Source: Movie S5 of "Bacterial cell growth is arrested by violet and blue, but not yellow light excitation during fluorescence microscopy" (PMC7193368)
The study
The authors expose live bacteria to the excitation light used in fluorescence microscopy (violet, blue for CFP, green for YFP) or to white light only, and test whether and how this affects growth and the cell cycle.

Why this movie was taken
It is one of a set comparing illumination conditions in Bacillus subtilis. Strain KS188 carries a tetO array near the chromosomal replication origin and makes a YFP-tagged Tet repressor that binds it, marking the origin region. Cells lie on an agarose pad containing growth medium. Every 10 s they received a 200 ms YFP exposure from a metal halide lamp (120 W), and two seconds later a bright field image was taken. Only the bright field images are shown, in a single grey panel, so the YFP signal is not visible. The file has 100 frames; if each is one 10 s step, it covers about 16.5 min. No clock or scale bar is printed.

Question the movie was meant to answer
What happens to the growth and shape of B. subtilis cells during repeated YFP lamp excitation?

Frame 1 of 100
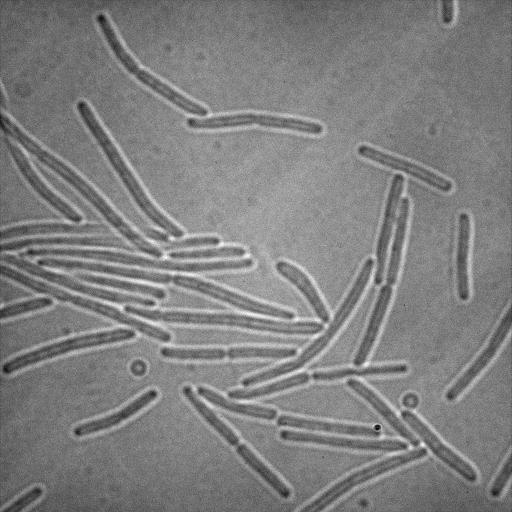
These Bacillus subtilis cells are rods under turgor, held in shape by a thick peptidoglycan wall. In this species, MreB-guided enzymes insert new wall along the cylinder while hydrolases loosen the old, so a cell lengthens at nearly constant width [PMC6126333]. FtsZ then directs a septum at midcell, and daughters often stay joined until autolysins split them. Wall synthesis needs precursors, ATP and an energised membrane, which makes elongation a sensitive readout of physiological health.

The experiment asks whether pulses of YFP excitation disturb that machinery. Light absorbed by YFP-TetR or by the cell's own pigments could generate reactive oxygen species, and the lamp could also warm the cells; bright field alone cannot separate these. The useful yardstick is the companion movie of cells given bright field light only: there most measurable rods lengthen by about 0.5% per minute, a doubling time of roughly 2 to 3 h. Unharmed cells here should then gain only about 8% over the movie, not the 20 to 45% that 30 to 60 min doublings would give.

At the start, the population looks intact and recently growing: the rods are evenly wide and smooth-edged, with no obvious bulging or ghost cells. Narrow clefts between end-to-end cells mark sisters that have recently divided, and the long, unconstricted rods are probably unseparated chains or cells nearing division. Crowded bundles sit beside isolated cells with room to extend. A single frame cannot show growth rate, so these lengths serve as the baseline.

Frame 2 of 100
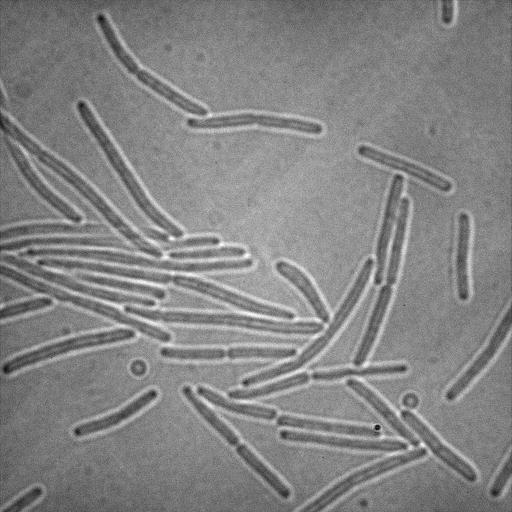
The cells show no visible response over this single 10 s step. Every rod keeps its width, smooth outline and dark cytoplasm, and the clefts between sister cells are no deeper, so the envelopes are still intact and turgor is probably holding. A sudden rupture of wall or membrane would let cytoplasm escape and make a cell pale within seconds, and none does, which argues against immediate lysis.

The lack of lengthening says nothing yet about growth. At a 30 to 60 min doubling time, a rod would add only about 0.2 to 0.4% of its length in 10 s, too little to see here, so healthy elongation and a complete stop would look the same. Slower harm, such as oxidative damage or loss of membrane potential, could also be hidden. If each image follows its pulse as described, the first frame was already taken after one exposure, so it is an early baseline, not an unexposed one.

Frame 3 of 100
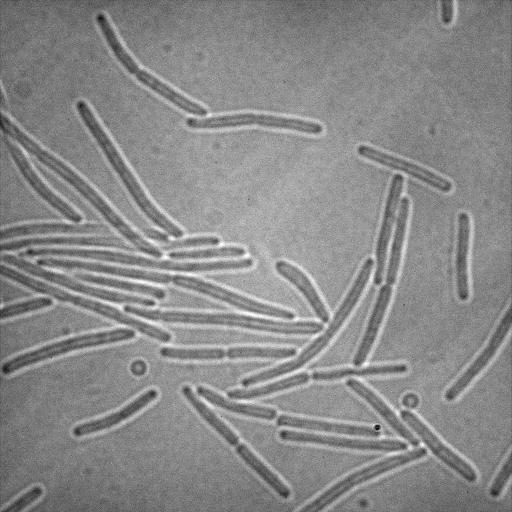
The cells again show no visible response, now after about three pulses, or 0.6 s of YFP excitation in total if the schedule holds. Isolated rods and those packed in bundles keep the same length, width and smooth outline, and the joined sisters stay aligned end to end with no deeper cleft. The slight differences in shading inside some rods are no more than a small focus change would give, so they do not indicate cytoplasm loss or plasmolysis.

Envelope integrity therefore seems to survive the first exposures, in isolated and crowded cells alike. Growth remains untested: even healthy rods would have gained less than 1% in length since the first frame. Any photochemical harm is probably either absent or still confined to molecules, such as oxidised proteins or a weakened membrane potential, which bright field would reveal only later through slowed elongation.

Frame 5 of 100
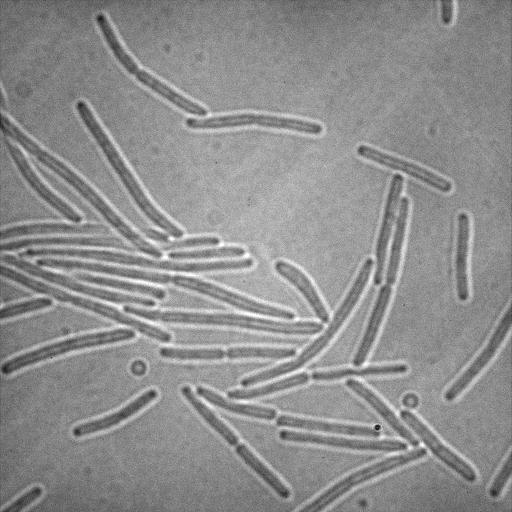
The cells still show no visible response after about five pulses, roughly 1 s of YFP excitation in total. Isolated rods keep their length, width and dark cytoplasm, and the clefts between joined sisters are no deeper, so no envelope has failed and no division step has visibly advanced.

Growth cannot yet be tested. Over the 40 s since the first frame, rods growing like the bright-field-only controls would lengthen by only about 0.3%, which small focus changes at the poles easily hide. The best early signs should come from long rods and end-to-end chains, where small gains add up and push the ends outward or against neighbours. None of the bundled cells has yet clearly slid or buckled, but over so short a time that fits normal growth as well as arrest.

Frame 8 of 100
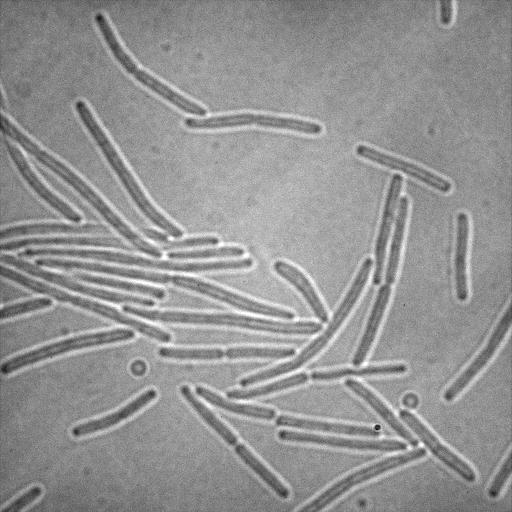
The cells show no reliable elongation after about eight pulses, roughly 1.6 s of YFP excitation in total. Isolated rods keep their length and width within focus error, and the whole field moves together by a tiny amount, which is drift rather than cells pushing one another. The two-cell chain lying between the two transverse rods is worth watching: its lower pole abuts one of them, while its upper pole still stops short of the other. Growth should therefore drive the free pole forward along its neighbour. So far the chain stays straight, and its contacts and septal cleft look the same.

This stillness does not imply slow growth. Rods growing at the bright-field-only rate would add about 0.25% over these 30 s and 0.6% since the first frame, too little to see. Dark cytoplasm and smooth outlines show that envelopes remain intact, so any stress has not progressed to lysis.

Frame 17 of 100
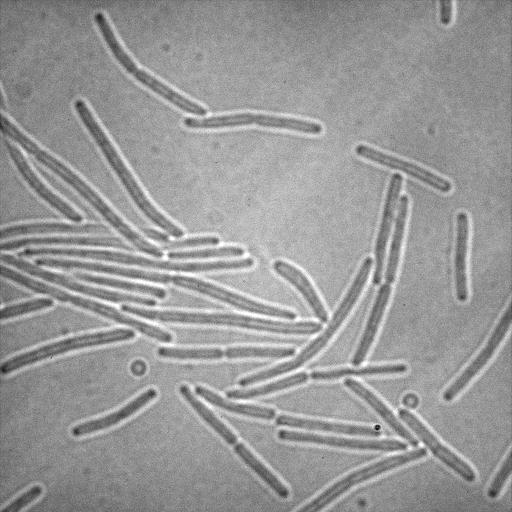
The cells are now lengthening, slowly but at about the pace of unexposed cells. Over these 90 s most measurable rods and chains gain about 0.5 to 0.8%, and the bright-field-only controls would add about 0.75%. In and around the bundle, some tips sit very slightly farther out in opposing directions, which drift alone would not produce. Each gain is close to the measurement limit, but nearly all cells share its sign, so wall insertion has probably continued throughout the first pulses.

The bundled rods have not buckled or clearly slid, and the clefts between sisters have not deepened. Shape and dark cytoplasm also persist after about 17 pulses (3.4 s of exposure), so the wall is neither bulging nor rupturing. Nothing yet points to restricted energy or precursor supply, although a small slowing would be hidden by error over so short a time.

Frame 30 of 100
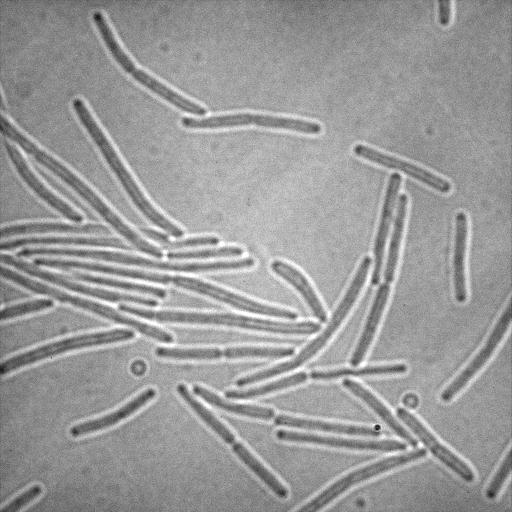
The cells keep inserting cylinder wall at a pace close to that of unexposed cells. Over these 130 s the rods and chains gain about 0.7 to 1.1%, against roughly 1% expected from the bright-field-only controls. Both of the isolated short rods lengthen too, by about 1%, so growth is not confined to long chains. Poles at opposite ends of a cell move apart once the shared drift is allowed for, which only elongation would produce.

Some bundle tips have edged outward in opposite directions, an early sign that packed rods move along one another as they lengthen. No chain visibly buckles and no sister cleft clearly deepens, so division makes no visible progress. Shape and dark cytoplasm persist after about 30 pulses (6 s of exposure). The elongation machinery therefore appears to be working normally for this pad, and the light has caused no obvious deficit so far.

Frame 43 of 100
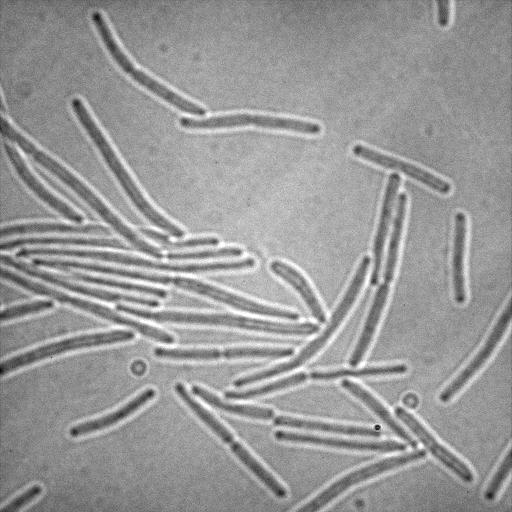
The cells have not slowed: they lengthen at about the same rate as before. Typical rods and chains gain roughly 1% over these 130 s, about what unexposed cells on such a pad would add, and the total since the start is near 4%. Individual gains vary from almost nothing to about 1.5%, a spread that is mostly measurement error. Isolated rods and crowded ones both grow, so neither free space nor contact changes the rate noticeably.

In the bundle, tips facing opposite ways have now moved apart by nearly one cell width since the first frame. Lengthening is thus spreading the bundle along its axis instead of buckling it. After about 43 pulses (8.6 s of exposure), shape and dark cytoplasm persist and no new septum or deeper cleft appears. Continued orderly elongation implies that energy and wall precursors are still being supplied; a small light effect could be hidden in the spread between cells.

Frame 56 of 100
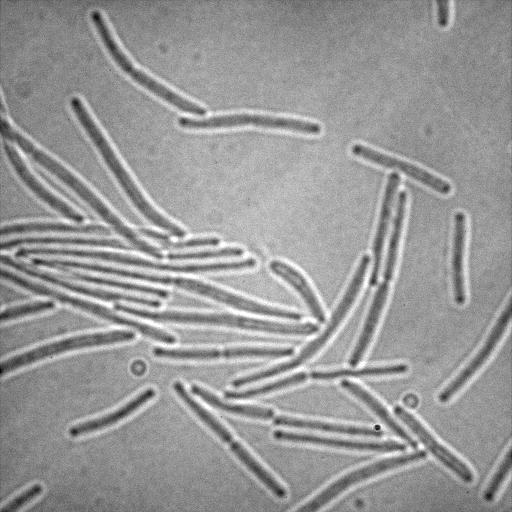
The cells are still lengthening, by about 0.5 to 1% over these 130 s, a little under or equal to the rate of unexposed cells. In open space the poles of long rods and two-cell chains move apart once drift is allowed for, and bundle tips advance in opposite directions. The change within this one interval is close to the measurement limit, so it does not show a real slowing; the total since the start is between 4 and 5%.

After about 56 pulses (11.2 s of exposure), no sister cleft clearly deepens. Beneath the transverse rod, the free pole of the two-cell chain is creeping past its side-by-side neighbour, as expected if the chain grows with its other pole blocked. Shape and dark cytoplasm persist, so the envelope is still sound. Slow insertion along the cylinder fits an ordered elongation machinery, and there is no need to suppose that light has cut its supply of energy or precursors.

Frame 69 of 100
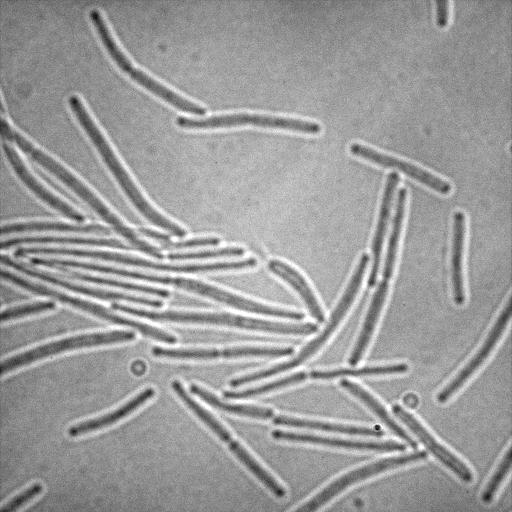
The cells keep inserting wall at the same rate, with no sign of decline. Rods and end-to-end chains typically gain about 1% over these 130 s, as bright-field-only cells would, and the isolated rods share in it with gains of about 0.5 to 1%. Poles at opposite ends move apart relative to debris on the pad, which drifts with the cells, so drift does not explain the gain.

In the bundle, rods slide along one another: some tips advance while neighbours extend the other way. The chain beneath the transverse rod does the same, its free pole closing further on the tip beside it. After about 69 pulses (13.8 s of exposure), no rod has become pale or swollen and no sister cleft clearly deepens. If unrepaired photodamage were building up strongly, elongation should be falling by now. A steady rate suggests that damage is either slight or repaired as fast as it forms, though a gradual decline this small could be missed.

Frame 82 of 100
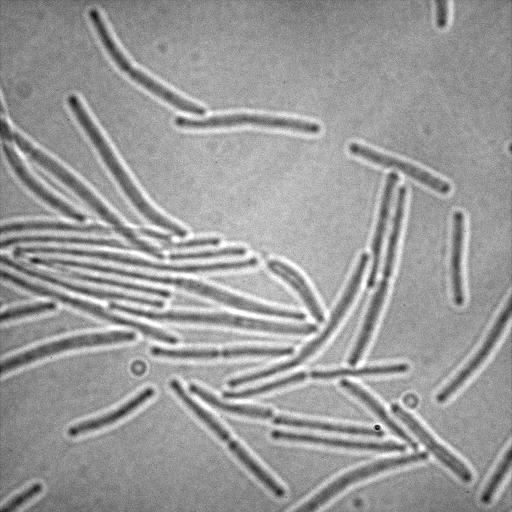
The cells keep elongating at a similar rate, gaining about 0.3 to 1% over these 130 s, or 6 to 7% since the start. Several chains and bundled rods push poles outward beyond the drift shared with the pad, and neighbouring tips advance in opposite directions. Because *B. subtilis* inserts wall along the cylinder, the same relative rate gives a short rod less absolute gain. Cells nonetheless differ: the transverse rod has so far gained roughly 9%, the isolated curved rod below the bundle only about 4 to 5%.

The bundle is slowly rearranging as its rods slide, without buckling. Under the transverse rod, the free pole of the chain has closed nearly half the distance to its neighbour's tip. After about 82 pulses (16.4 s of exposure), dark cytoplasm and sister clefts persist without clear change. Crowded and free cells therefore go on growing much as unexposed cells do, which argues against a general shortage of energy or precursors.

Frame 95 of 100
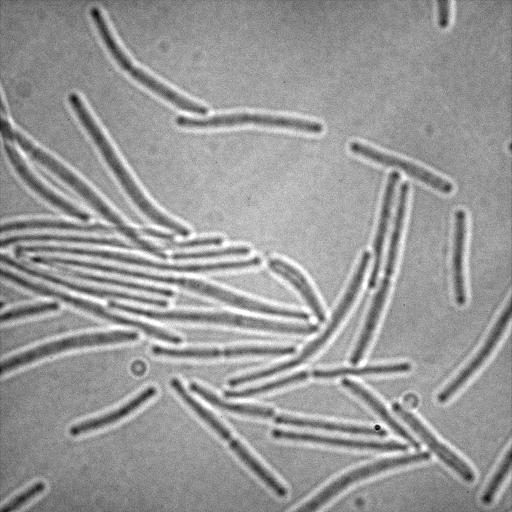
The cells keep elongating near the end of the movie, with no arrest. Most rods and chains gain about 0.9 to 1.4% over these 130 s, and the long rod running up from the bundle gains about 1%, chiefly at its bundle-side pole once drift is removed. The whole field also shifts slightly here, so the shared movement of tips in one direction is not growth. If sustained, about 1% per 130 s implies a doubling time of roughly 2 to 3 h, which matches the bright-field-only cells.

Under the transverse rod, the free pole of the two-cell chain has now closed more than half of its initial lag behind the neighbouring tip, and bundle tips continue to advance past one another. After about 95 pulses (19 s of exposure), dark cytoplasm and rod shape persist and no cleft clearly deepens. Wall insertion is still coordinated, and nothing in its rate requires photostress. The comparison is with different fields and strains, so mild slowing cannot be excluded.

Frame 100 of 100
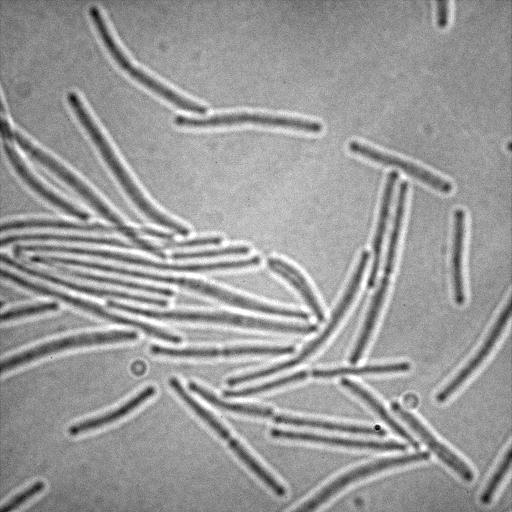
The cells show no measurable elongation over these last 50 s. Once the shared drift is subtracted, isolated rods, the two-cell chain below the bundle and the long rod above it all keep their pole-to-pole lengths. This does not indicate arrest, because the steady growth seen earlier would add well under 1%.

Over the whole movie the rods and chains gain roughly 4 to 10%, typically about 7%, with no clear slowing. That implies a doubling time of about 2 to 4 h for most cells, and bright-field-only cells of the same study grow about as fast.

After about 100 pulses (20 s of exposure), rod shape, dark cytoplasm and sister clefts remain without clear change. The cells thus end intact and still growing until shortly before, without lysis, bulging or visible division progress. Continued orderly wall synthesis suggests that this dose of YFP lamp light has not stopped the elongation machinery; the slow pace probably belongs to the pad or medium instead.

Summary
These *B. subtilis* rods grow by inserting peptidoglycan along their cylinder, guided by MreB filaments, while turgor stretches the wall. Elongation without swelling therefore reports working wall synthesis and energy supply.

Growth was undetectable over the first minute or so, but over the whole movie (about 16.5 min) every rod and chain that could be measured lengthened. Gains were about 4 to 10%, typically 7%, spread fairly evenly over time. That implies a doubling time near 2.5 to 3 h, within a range of about 2 to 5 h between cells.

The companion movie of cells given bright field light only shows that this pace is usual for these pads: its well-tracked rods gained about 4 to 7% in 11 min, against 2 to 7% here over the same span. In the bundle, overlapping rods slid past one another and several tips advanced. No cell visibly lysed, bulged or completed a new division.

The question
During repeated YFP excitation the cells keep elongating and keep their rod shape. The long free rod above the bundle, the free two-cell chains and the transverse rod each lengthen by roughly 5 to 10%, at most bowing slightly and without buckling or swelling. Pole-to-pole length excludes drift as the cause. A gradual focus change could account for about 1%, mainly early on, but not for gains that scale with cell length.

The movie clearly argues against growth arrest or gross shape damage within about 100 pulses (20 s of exposure), and the comparison with bright-field-only cells shows no obvious slowing. Arrest would have been seen: in the companion movie with 445 nm laser pulses, rods gain almost nothing over a similar time, although that field looks the same as the one filmed under 514 nm, so earlier exposure may have contributed. A slowing of perhaps a third could still be missed, because fields and strains differ and few cells were measured. Whether division is affected cannot be told, because 16.5 min is short.

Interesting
Side-by-side cells slide past each other. Beneath the transverse rod, one partner's tip starts well behind its neighbour's and closes more than half the lag by frame 100. It belongs to a two-cell chain whose other pole abuts a second rod, and the chain's own gain of about 8% is nearly enough to explain the advance. Growth may thus be relieved by sliding rather than buckling, which would fit weak lateral adhesion. I am sure of the sliding, less of the adhesion. Matrix or adhesion mutants, tracked with beads in the pad, would test it.

Elongation seems to differ between cells: the transverse rod gains about 10%, an isolated curved rod nearer 5%. This could reflect cell-cycle stage, metabolic state or differing light sensitivity. Confidence is low, given measurement error and a similar spread in the bright-field-only cells. Membrane-dye segmentation with a matched unexposed control would test it.

Cells lengthen while no new cleft becomes visible. At a doubling time of 2 to 3 h, few divisions are expected in 16.5 min, so this is probably just too short. A delay through the SOS-induced division inhibitor YneA [PMC13396833] remains possible. Confidence is low, because defocus blurs the septa. FtsZ and YneA reporters, followed over several generations with and without light, would distinguish these.

